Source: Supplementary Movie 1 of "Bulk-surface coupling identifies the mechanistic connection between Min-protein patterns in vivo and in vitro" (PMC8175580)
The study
MinD and MinE are E. coli proteins that help position the cell-division machinery. MinD binds the membrane with ATP; MinE binds MinD and triggers its release. The authors put purified proteins into wide, flat, cell-free microchambers lined with lipid bilayer, and vary the chamber height, i.e. the volume of solution per membrane area.

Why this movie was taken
It compares chambers of different heights at the same protein concentrations (1 µM MinD, 1 µM MinE, with ATP and a regeneration system). Green is MinD (Cy3), red is MinE (Cy5), overlaid; spinning-disk fluorescence imaged at the membrane. Five panels side by side, one chamber each. Heights are not printed; from the matching figure they are probably 2, 6, 15, 25 and 57 µm, left to right. Imaging began about 30 min after protein injection; the printed clock runs from 0 to 54 min over 55 frames, about 1 min per frame. Scale bar 100 µm.

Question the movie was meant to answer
How does the distribution of MinD and MinE on the membrane look and change over time in each chamber, and does it differ with chamber height?

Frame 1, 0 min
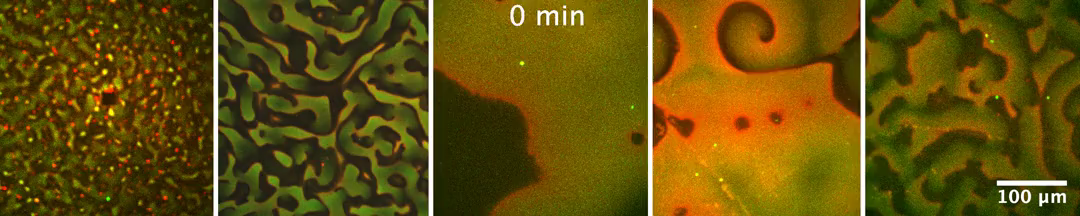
MinD and MinE are building membrane patterns out of a chemical cycle that ATP keeps running. MinD-ATP binds the bilayer and recruits more MinD, as well as MinE. MinE stimulates MinD's ATPase, so MinD drops off and must exchange its nucleotide in solution before rebinding. In E. coli this cycle sweeps MinD from pole to pole. Here the solution is the reservoir: a taller chamber holds more protein per membrane area and lets concentration differences build up away from the surface, so varying height tests how bulk and membrane are coupled.

About 30 minutes after injection, every chamber already has an uneven protein distribution. In the shallowest, MinD and MinE form small, crowded patches and puncta. In the next, MinD-rich domains interlace with depleted membrane, and MinE is concentrated along their borders. In the middle chamber both proteins cover most of the membrane around a large bare region, whose rim is MinE-rich, probably where MinE outcompetes MinD rebinding. The fourth has a spiral and small holes in a broad covered area; the tallest has branching bands with MinE-rich edges. The spiral suggests a rotating wave, but one frame cannot show which patterns travel and which stand still.

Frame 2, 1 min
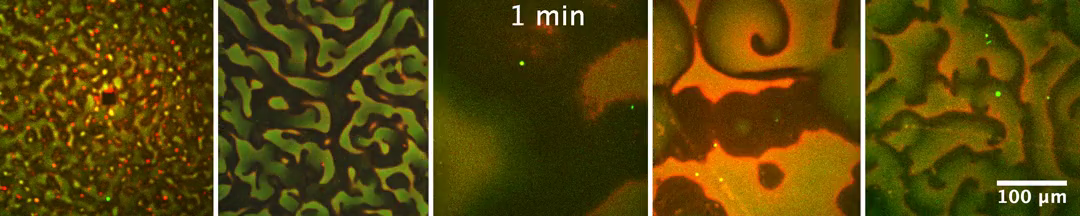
The MinD-MinE cycle is switching whole stretches of membrane between bound and released states within a minute. In the fourth chamber, the small holes have grown and merged into one cleared zone, their MinE-rich edges advancing roughly 35 µm, or about 0.6 µm/s. These edges are therefore travelling release fronts, where MinE probably accumulates on the remaining MinD and strips it off. A faint MinD patch is already returning at an original hole's centre: the membrane that emptied first reloads first, as expected for an outward-spreading wave. The spiral persists, but one-minute sampling cannot give its rotation rate.

The middle chamber has nearly inverted. The formerly covered membrane is mostly empty except for MinE-rich remnants, while diffuse MinD is loading onto part of the area that was bare, so that region was a passing phase. The tallest chamber inverted too: about three quarters of its membrane exchanged band for gap. In the second, about half did. Only the shallowest stayed close to its first pattern, so its cycle is either much slower or static.

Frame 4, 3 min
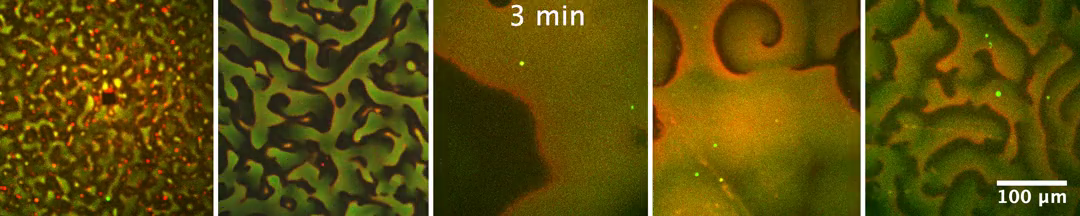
The MinD-MinE cycle has refilled the membrane it emptied, and the order of binding is now visible. In the fourth chamber, the faint MinD patch spread into a diffuse MinD-rich layer by 2 min, and by 3 min its MinE share had risen, strongest where loading began. This fits MinD-ATP binding first and MinE joining it. The lower hole meanwhile expanded until only MinE-rich remnants were left, then also reloaded from its centre, so each site lags according to when it cleared.

In the middle chamber, MinD loading swept across with a diffuse edge, and a sharp, MinE-rich release front followed, covering about 90 µm in the last minute (roughly 1.5 µm/s if it is the same front). By 3 min the front again stands almost where it stood at 0, so one round takes about 3 minutes. Loading is probably gradual because MinD arrives from the bulk, whereas release is abrupt because accumulated MinE strips MinD cooperatively.

The spiral's core has persisted. The second chamber's domains largely inverted between 0 and 2 min, emptying where they had been bound and loading in the old gaps, so they oscillate too. Bands and gaps keep exchanging in the tallest; the shallowest changes slowly.

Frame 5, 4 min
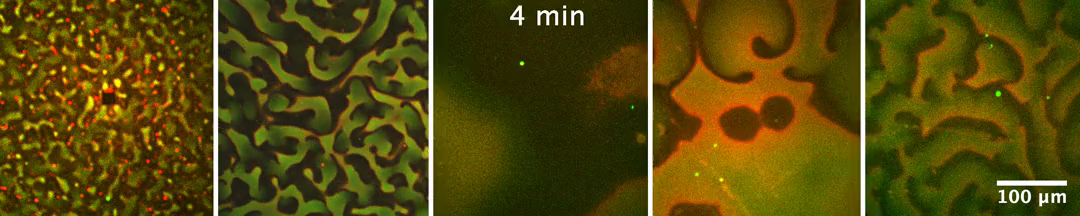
The MinD-MinE cycle has entered another release phase, and in the fourth chamber MinE enrichment preceded clearing. Two rounded bare patches, each roughly 50 µm across, have opened and are touching where MinE's share was highest a minute ago, while surrounding membrane stays loaded. The first area to reload is thus among the first to empty again, about 4 minutes after the earlier holes. This suggests a local oscillation, MinE probably building up until release outruns MinD rebinding; one return is too little to fix a period.

In the middle chamber, release has swept almost the whole field, leaving shrinking MinE-rich islands, one apparently closed in from several sides. MinD is already returning as a diffuse patch within the area bare at 3 min, so neighbouring membrane cycles out of phase.

The spiral arm has shifted around a persistent core, supporting a rotating wave. The second chamber's domains have come back close to their arrangement at 0 min after inverting in between, a round of about 4 minutes at the same sites. The tallest chamber's bands again moved into former gaps within the minute, while the shallowest's small patches have changed only a little.

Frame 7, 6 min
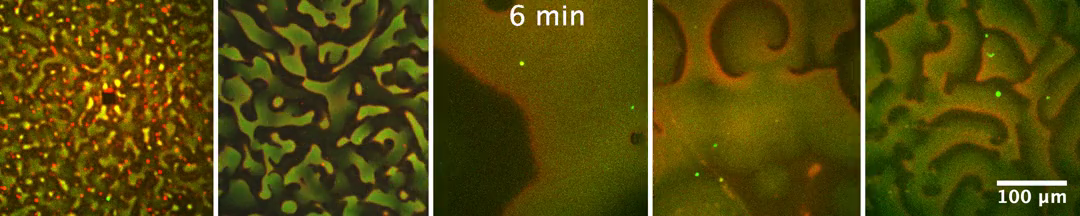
The MinD-MinE cycle has completed another release and reload in the fourth chamber, again in the order each site emptied. By 5 min the paired holes had merged into a broad cleared zone, with two faint MinD patches at the original hole centres; by 6 min that zone was loaded with both proteins. A separate hole opened lower down at 5 min, ahead of the main front, and a MinD patch now marks its centre too. Membrane can therefore start release locally, without waiting for a front.

In the middle chamber, a diffuse MinD-rich layer spread from the patch seen at 4 min, with a MinE-rich release front behind it. That front moved roughly 85–105 µm from 5 to 6 min, supporting a speed near 1.5 µm/s, and it again stands where fronts stood at 0 and 3 min: a regular 3-minute round.

The spiral core persists. The second chamber's domains have inverted again since 4 min, emptying and reloading out of phase with their neighbours. In the tallest, most bands and gaps still change places each minute, so its waves travel a large part of a wavelength between frames. The shallowest changes slowly.

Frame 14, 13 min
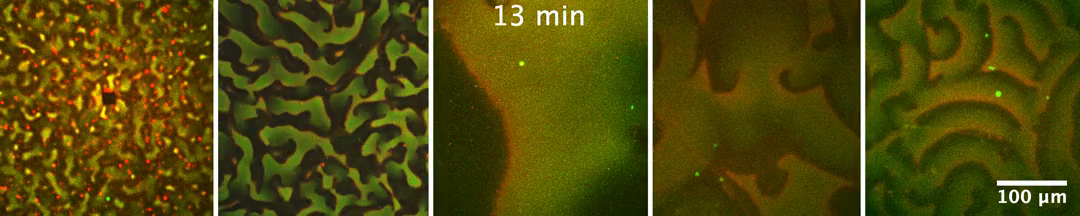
The MinD-MinE cycle has settled into repeating rhythms, but the middle chamber is already slowing. Its release fronts cross the central membrane near 6, 9.5 and 13 min, so the 3-minute round has stretched to almost 4. Each starts on the same side: a diffuse MinD layer spreads from there, MinE joins, and a sharp MinE-rich release front follows. That side probably acts as a pacemaker, or the waves arrive from outside the field.

In the fourth chamber, holes reopened at 8 and 12 min, following those at 0 and 4: a round of just under 4 minutes beside spirals that return about every 3. Its signal has nearly halved since the start, MinE's more than MinD's; bleaching and protein loss would look alike.

The tallest chamber now has nested arcs about 46 µm apart. Their one-sided MinE rims, which trail in the middle chamber's waves, imply arcs moving outward, about 0.6 wavelength per frame: roughly 28 µm per minute (0.5 µm/s) and 1.6 minutes per round, if no whole wavelength is skipped. The second's domains still return every 4 minutes. In the shallowest, most patches and gaps exchanged places over 8 minutes, so that pattern oscillates too; only the MinE-rich puncta stay put.

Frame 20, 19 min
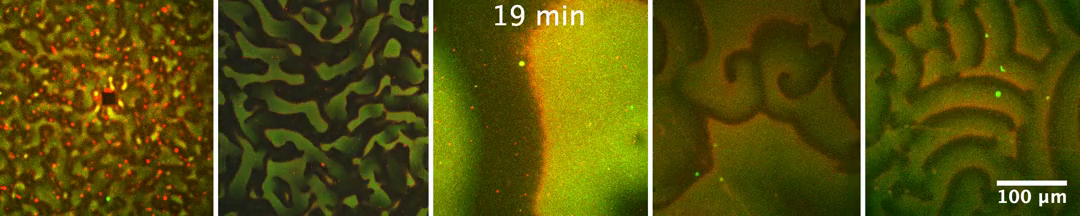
In the middle chamber, the MinD-MinE cycle has slowed further as its bound layer brightens. Release fronts occupy nearly the same central position at 14 and 19 min, so this round took about 5 minutes. The latest front advances only about 40 µm per minute (roughly 0.7 µm/s). The order is unchanged: a diffuse MinD edge leads, MinE joins, and a MinE-rich rim ends the bound phase. MinD signal on bound membrane is about 1.7 times that at 13 min, and MinE's share has fallen, which could delay release. Cleared membrane brightens too, so focus or illumination may contribute. At 15 min a hole opened ahead of the front, with MinD already returning inside, at the same spot as at 0, 6 and 10 min; a fixed surface feature there probably starts release early.

In the fourth chamber, paired spirals with opposite curl persist, and their fronts meet in cusps, as expected where refractory waves cancel. The tallest chamber keeps its nested arcs while individual waves pass through. The second's domains still invert and return, now about every 5 minutes, but are dimmer. The shallowest's patches have again largely exchanged with the gaps over about 8 minutes.

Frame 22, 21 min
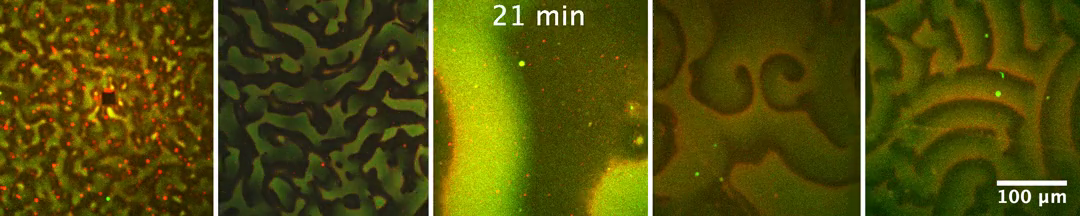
In the middle chamber, the MinD-MinE cycle is finishing one release while the next bound layer advances behind it. The release front moved about 50 µm by 20 min and became ragged, then by 21 min the upper membrane had cleared across roughly 100 µm. That is too far for the earlier 0.7 µm/s, so the membrane probably reached its release threshold over a wide area almost together, aided by the hole reopening at its fixed spot, rather than being stripped only from the edge. The lower corner, which loaded last, stays bound longest.

Opposite it, the MinD-led loading edge advances about 40 µm per minute. MinE catches up behind it, and a new MinE-rich release rim has already entered, making the bound layer a travelling band.

In the fourth chamber, the spirals are now almost mirror images around persistent cores, close to their positions at 18 min, so one turn takes about 3 minutes. The tallest keeps its arc arrangement, but its bands still move more than half a wavelength between frames. The second's domains have mostly inverted since 19 min. The shallowest's patches reshape only gradually, as its slow oscillation predicts over two minutes.

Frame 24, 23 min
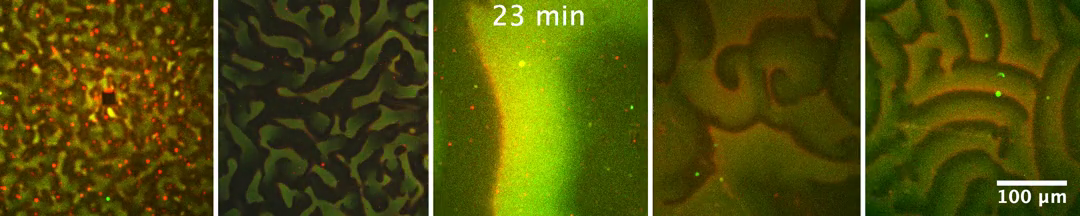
The middle chamber's MinD-MinE cycle now runs as a travelling pulse. The diffuse MinD loading edge and the sharp MinE-rich release rim each advance about 35 µm per minute (roughly 0.6 µm/s), so the bound layer stays about 100 µm wide. At that speed, a given patch of membrane holds MinD for about 3 minutes before MinE clears it. MinE's share still rises from front to rear, so the bound time is probably set by how long MinE takes to reach its release threshold.

The corner remnant shrank by 22 min and had gone by 23, its protein returning to solution. Meanwhile, diffuse MinD is loading in the opposite upper corner, ahead of the main band. Local rebinding from the bulk could explain this, but a wave entering from outside the field could too.

In the fourth chamber, both spiral cores persist, but their arms have lost their mirror symmetry as fronts meet and reconnect. The second chamber's domains keep emptying and refilling while they dim. The tallest keeps its arc arrangement as waves run through it, and the shallowest's patches drift slowly around fixed MinE-rich puncta.

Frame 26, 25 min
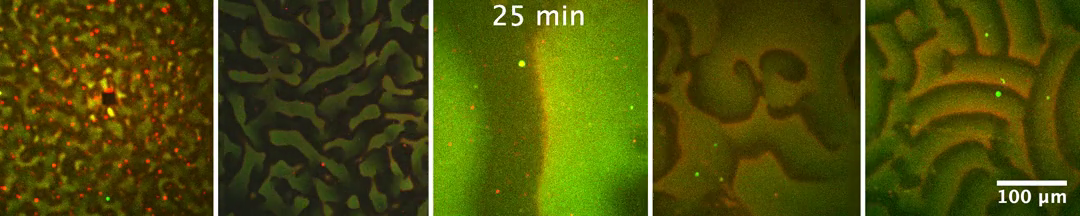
The MinD-MinE cycle in the middle chamber has shifted towards loading membrane faster than it clears it. The MinE-rich release rim keeps moving at about 30 µm per minute (roughly 0.5 µm/s), but by 24 min MinD had filled almost all the bare membrane ahead, leaving only a lower corner, which had loaded by 25. The bound layer has therefore widened past 130 µm, so a pulse of constant width is too simple. The corner patch seen at 23 min joined the main band, which points to MinD rebinding from solution over a wide area, possibly with an incoming wave. The layer is now more uniform and less bright, perhaps because a limited protein pool is spread over more membrane.

Behind the rim, a new MinD-led layer entered at 24 min and follows across a gap of about 100 µm, so cleared membrane reloads within roughly 3 minutes.

In the fourth chamber, the two spiral cores persist as their arms reconnect, while a release front below has eroded a bound domain by about 15–20 µm per minute. In the tallest, outward waves keep replacing bands with gaps each minute. The second's domains still invert, now taking nearly 6 minutes to return, and the shallowest's patches are dimming.

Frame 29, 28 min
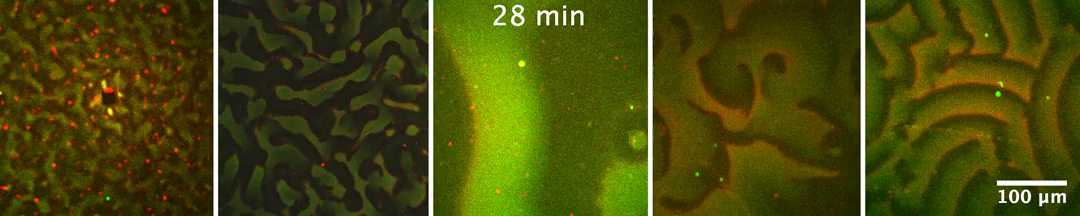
The MinD-MinE cycle in the middle chamber has swung back: release now outruns loading, so the wide layer at 25 min was a passing phase. The MinE-rich rim advanced about 35 µm by 26 min, but the upper membrane then emptied faster than the rim was moving, again suggesting that a broad area reached its release threshold nearly together. By 28 min only the corner that loaded last remains bound, plus a small island on the fixed surface feature, supporting the idea that release follows the age of the bound layer.

Behind, the MinD-led loading edge advances about 30 µm per minute (roughly 0.5 µm/s), followed by a new release rim that entered at 27 min. The previous rim entered around 21 min, so the cycle has probably lengthened to about 6 minutes.

In the fourth chamber, spiral arms keep turning and reconnecting, and a separate front briefly curled at a free end, perhaps a broken wave. The tallest chamber looks alike at 25 and 28 min because about two waves pass in three minutes; between those frames bands and gaps exchange. The second's domains have inverted over the same interval, and the shallowest's patches, about a quarter dimmer than at 23 min, continue their slow exchange.

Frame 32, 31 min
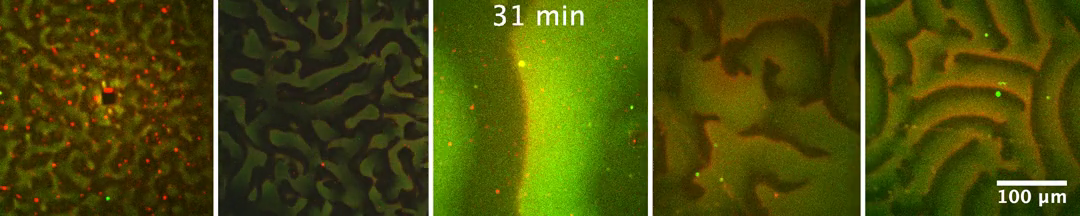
In the middle chamber, the MinD-MinE cycle repeats its slow round, and clearing again dictates where loading resumes. The last bound corner shrank and was gone by 30 min, about 7 minutes after the previous corner remnant vanished; a new MinD layer entered behind the rim at 30 min, against 24 min before. Both support a period of roughly 6–7 minutes. The MinE-rich rim and MinD edge advanced about 25 µm per minute (0.4 µm/s) until MinD also loaded the upper corner ahead and merged with the band. This happened at 23–25 min too, on membrane that had emptied early, which favours rebinding from solution once a site recovers, although an incoming wave remains possible.

In the fourth chamber, one curled release front widened by about 20 µm per minute while MinD reloaded inside it. Where fronts converged, they pinched off MinE-rich islands that were gone a minute later, probably because MinE attacked from every side.

The second's domains have inverted again in three minutes, half of a roughly 6-minute round. The tallest's waves recur after three minutes, in step with this interval. The shallowest's patches partly match their arrangement 15 minutes ago, the first sign that they return.

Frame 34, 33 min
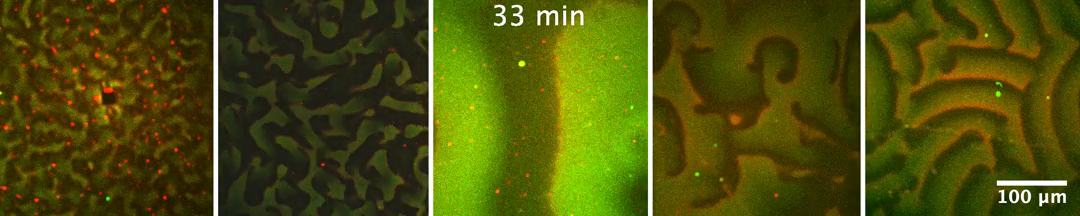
The MinD-MinE cycle in the middle chamber is reloading again, and loading ahead of the band is faster than the band's own travel. MinD filled the bare membrane ahead by more than 60 µm in one minute, leaving only the lower corner, nearly covered by 33 min. That corner was also last at 25 min, which further favours rebinding from solution as each site recovers. Behind, the MinE-rich release rim and the next MinD edge both advance about 25 µm per minute, keeping a gap near 90 µm, so membrane stays cleared for about 3.5 minutes. No new rim has entered since 27 min, so the round now exceeds 6 minutes.

In the fourth chamber, a hooked spiral tip persists while converging fronts narrow a MinE-rich bridge at 32 min and leave a shrinking island by 33, repeating the earlier pinch-off. Some arcs in the tallest break and rejoin while waves keep running outward through the same arrangement. The second's domains shrink behind MinE-rich edges as MinD fills neighbouring gaps, and the shallowest's patches shift only slightly in two minutes.

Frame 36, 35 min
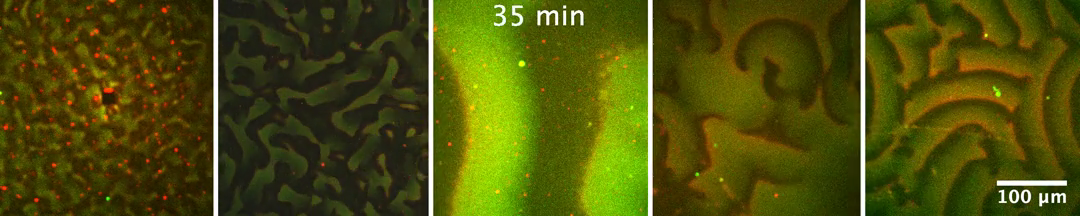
In the middle chamber, the MinD-MinE cycle has closed another slow round: a new MinE-rich release rim entered at 34 min, about 7 minutes after the last. Loading edge and release rims all advance about 25 µm per minute, with rims roughly 180 µm apart. That spacing divided by speed also gives about 7 minutes, split nearly evenly between bound and cleared phases. The lower corner finished loading, while the upper membrane ahead emptied separately from the rim, its edge ragged. As this area had loaded early, this again fits release following the age of the bound layer.

In the fourth chamber, the hooked front opened into a wide arc, its outer edge moving about 15 µm per minute while MinD reloaded inside. The old island disappeared, and a narrow bound bridge beside the spiral tip was severed by 35 min, so breaking fronts keep reshaping the wave around it. Much of this network returns about every 4 minutes.

The tallest chamber's arc arrangement persists, although each point is crossed by a wave about every 1.5 minutes. The second's domains continue their 6-minute inversion and return, and the shallowest's patches creep slowly past fixed MinE-rich puncta.

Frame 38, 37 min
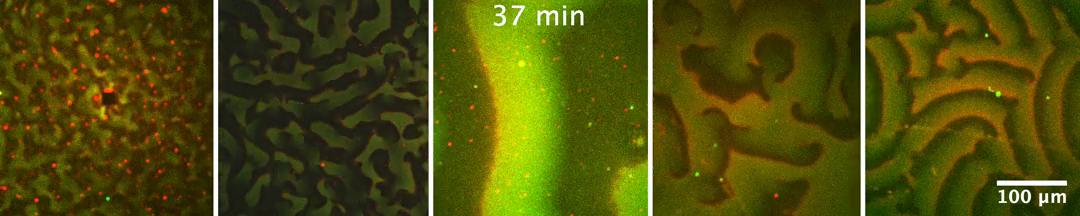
In the middle chamber, the MinD-MinE cycle is ending another bound phase while its travelling band slows. Release rim and MinD edge now advance together at about 20 µm per minute (0.3 µm/s), so the band stays about 90 µm wide. Ahead, the older layer again breaks up from within: by 36 min a hole had opened near its upper end, close to the fixed feature where earlier holes began, and by 37 only the late-loading lower corner and a small island remained. Faint MinD at the field edge behind the rim may mark the next loading, about 7 minutes after the last.

In the fourth chamber, release began in bound membrane beside an existing front, forming an elongated bare slot by 36 min that joined neighbouring cleared membrane by 37 and kept a hooked free end. The spiral core, cut off at 36 min, widened and joined the front beside it, so wave connections are rebuilt by local release as well as by rotation.

The tallest chamber keeps its arc arrangement while waves pass, with small reconnections. The second's domains keep emptying and refilling, no longer dimming. The shallowest's patches change slowly.

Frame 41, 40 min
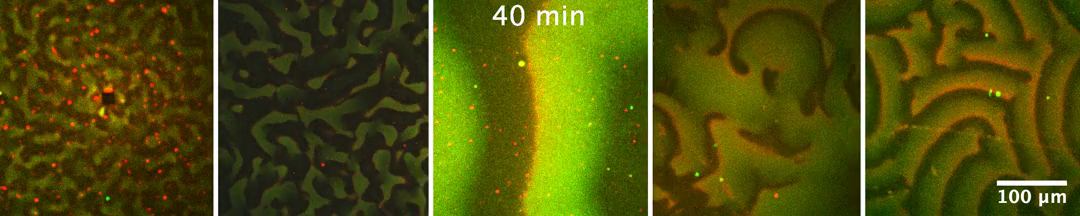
In the middle chamber, the MinD-MinE cycle is loading membrane faster than it clears it, so the bound band is widening again. The MinE-rich release rim advances only about 18 µm per minute (0.3 µm/s), while the MinD-led edge moves about 20–25 and also merges with MinD loading in the upper corner, again where membrane emptied early. The lower corner remnant was gone by 39 min, about 9 minutes after the previous one. Together with the slower rim, this suggests the round is still lengthening. Behind, the faint MinD at 37 min has become the next layer, following across a gap near 90 µm, so cleared membrane now waits nearly 4 minutes to reload.

In the fourth chamber, the curled front has opened into a wide arc, moving outward roughly 10–15 µm per minute as MinD reloads inside. A MinE-rich island pinched off at 38 min was gone by 39, and a small bare hook near the arc's centre probably marks the surviving spiral tip.

The second's domains have inverted since 37 min, and now need about 7 minutes to return. The tallest's waves again recur at this three-minute interval. The shallowest's patches resemble those of 15 minutes ago more clearly than before, confirming a slow oscillation.

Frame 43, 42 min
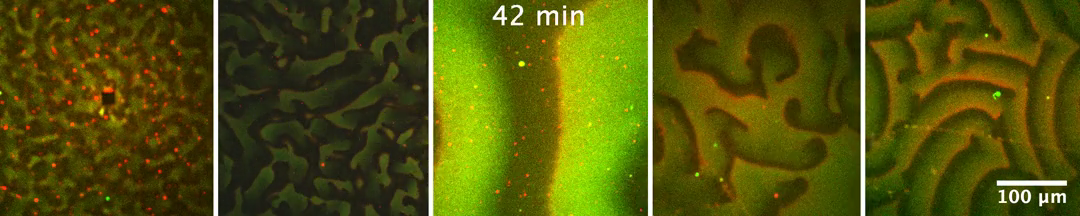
In the middle chamber, the MinD-MinE cycle is starting another slow round. A new MinE-rich rim is just appearing at the field edge at 42 min, about 8 minutes after the last, which supports continued lengthening. The existing rim still advances about 18 µm per minute, and the next MinD edge follows at a similar speed across a gap near 90 µm. Ahead, MinD covered the upper membrane within a minute, leaving only the lower corner, again last to load. MinE's share then rose across this layer, preparing it for release.

In the fourth chamber, the small bare hook grew to roughly 70 µm across, supporting its reading as a surviving spiral tip, while MinD refilled much of the old arc around it. A separate bare slot opened in bound membrane by 41 min and joined the hook by 42, so local release again rewired the wave. Two other free front ends curled further, as broken waves do in excitable media.

Waves keep crossing the tallest chamber's arcs without changing their overall layout. The second's domains continue their slower emptying and refilling, and the shallowest's patches shift only slightly over two minutes.

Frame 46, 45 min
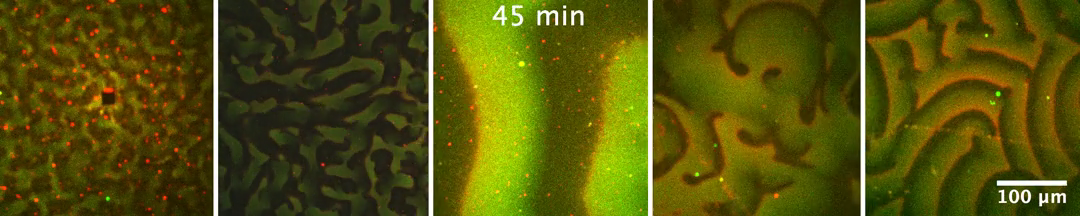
In the middle chamber, the MinD-MinE cycle keeps running as a slow travelling band, with membrane spending roughly equal times bound and cleared. The MinE-rich release rim that appeared at 42 min advances about 18 µm per minute, and the MinD-led edge ahead moves at nearly the same speed, so the band stays about 90 µm wide. Successive rims are about 175 µm apart, which at this speed means nearly 10 minutes per round, further evidence of slowing. The leading rim moves slightly faster, so the gap between the layers has widened to about 95 µm. Ahead, the lower corner finished loading as the upper membrane began emptying, again in the order it had loaded.

In the fourth chamber, the bare hook became a broad arc about 140 µm across, expanding outward as MinD filled its interior. Its inner end stayed curled beside a small bare slot, so free wave ends persist and probably keep reseeding rotation. Its patterns now take about 5 minutes to return.

The tallest chamber's waves recur over this three-minute interval, with small reconnections. The second's domains have mostly inverted, and the shallowest's patches have moved noticeably, still on a roughly 15-minute cycle.

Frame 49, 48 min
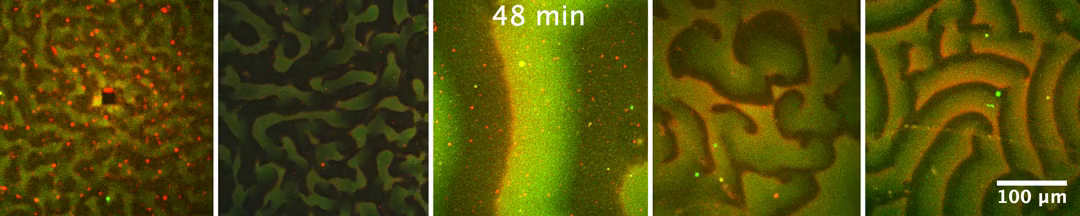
In the middle chamber, the MinD-MinE cycle is clearing an old layer from within while its main band travels on. The MinE-rich rim and MinD-led edge both advance about 16 µm per minute, keeping the band 80–90 µm wide. Ahead, a hole opened beside the old layer's rim at 46 min, where one had opened at 36; by 48 only the late-loading lower corner and a tiny patch around a bright spot remained, again matching release by layer age. MinD is already returning in the upper corner, and the next layer is entering behind, about 10 minutes after the last, so the round is still slowing.

In the fourth chamber, two facing curled fronts beside the old arc grew and joined into a two-lobed bare rim as MinD refilled inside, a counter-rotating pair reseeding the wave. Below it, converging fronts squeezed bound membrane into a thin MinE-rich bridge by 48 min.

In the tallest chamber, two waves have passed in three minutes, so the arcs look almost unchanged; their round, near 1.5 minutes, has not lengthened. The second's domains have inverted again, and the shallowest's patches continue their slow exchange with the gaps.

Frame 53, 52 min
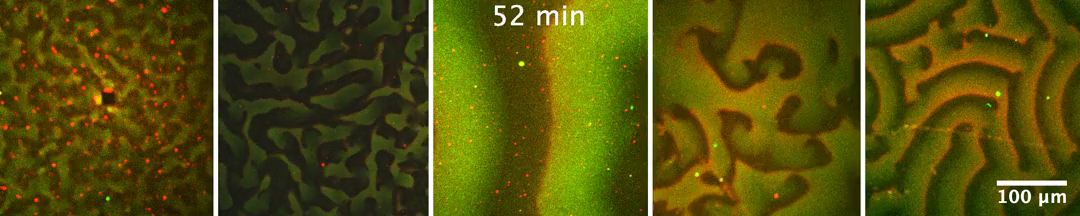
In the middle chamber, the MinD-MinE cycle has swung back to loading membrane faster than it clears it, while its release keeps slowing. The MinE-rich rim now advances only about 15 µm per minute (0.25 µm/s), but the MinD edge ahead merged with loading in the upper corner and covered nearly everything except the lower corner. The old remnant there had gone by 50 min, about 11 minutes after the previous one, so the round is still lengthening. Behind, the next MinD layer keeps pace across a gap near 90 µm, leaving membrane cleared for 5–6 minutes.

In the fourth chamber, MinD refilled the two-lobed front, leaving a curled free end; a new bare slot opened beside it by 49 min. Both grew and joined by 52, about 5 minutes after the last such pair joined, against just under 4 for the early holes, so this chamber has slowed, but less. The tallest has not slowed at all. A decline in ATP alone, if shared, is therefore unlikely to explain the middle chamber; its smaller solution reserve may matter.

The second's domains have mostly inverted since 48 min within their 7-minute round. The shallowest's patches have partly exchanged with the gaps over four minutes, as a 15-minute cycle predicts.

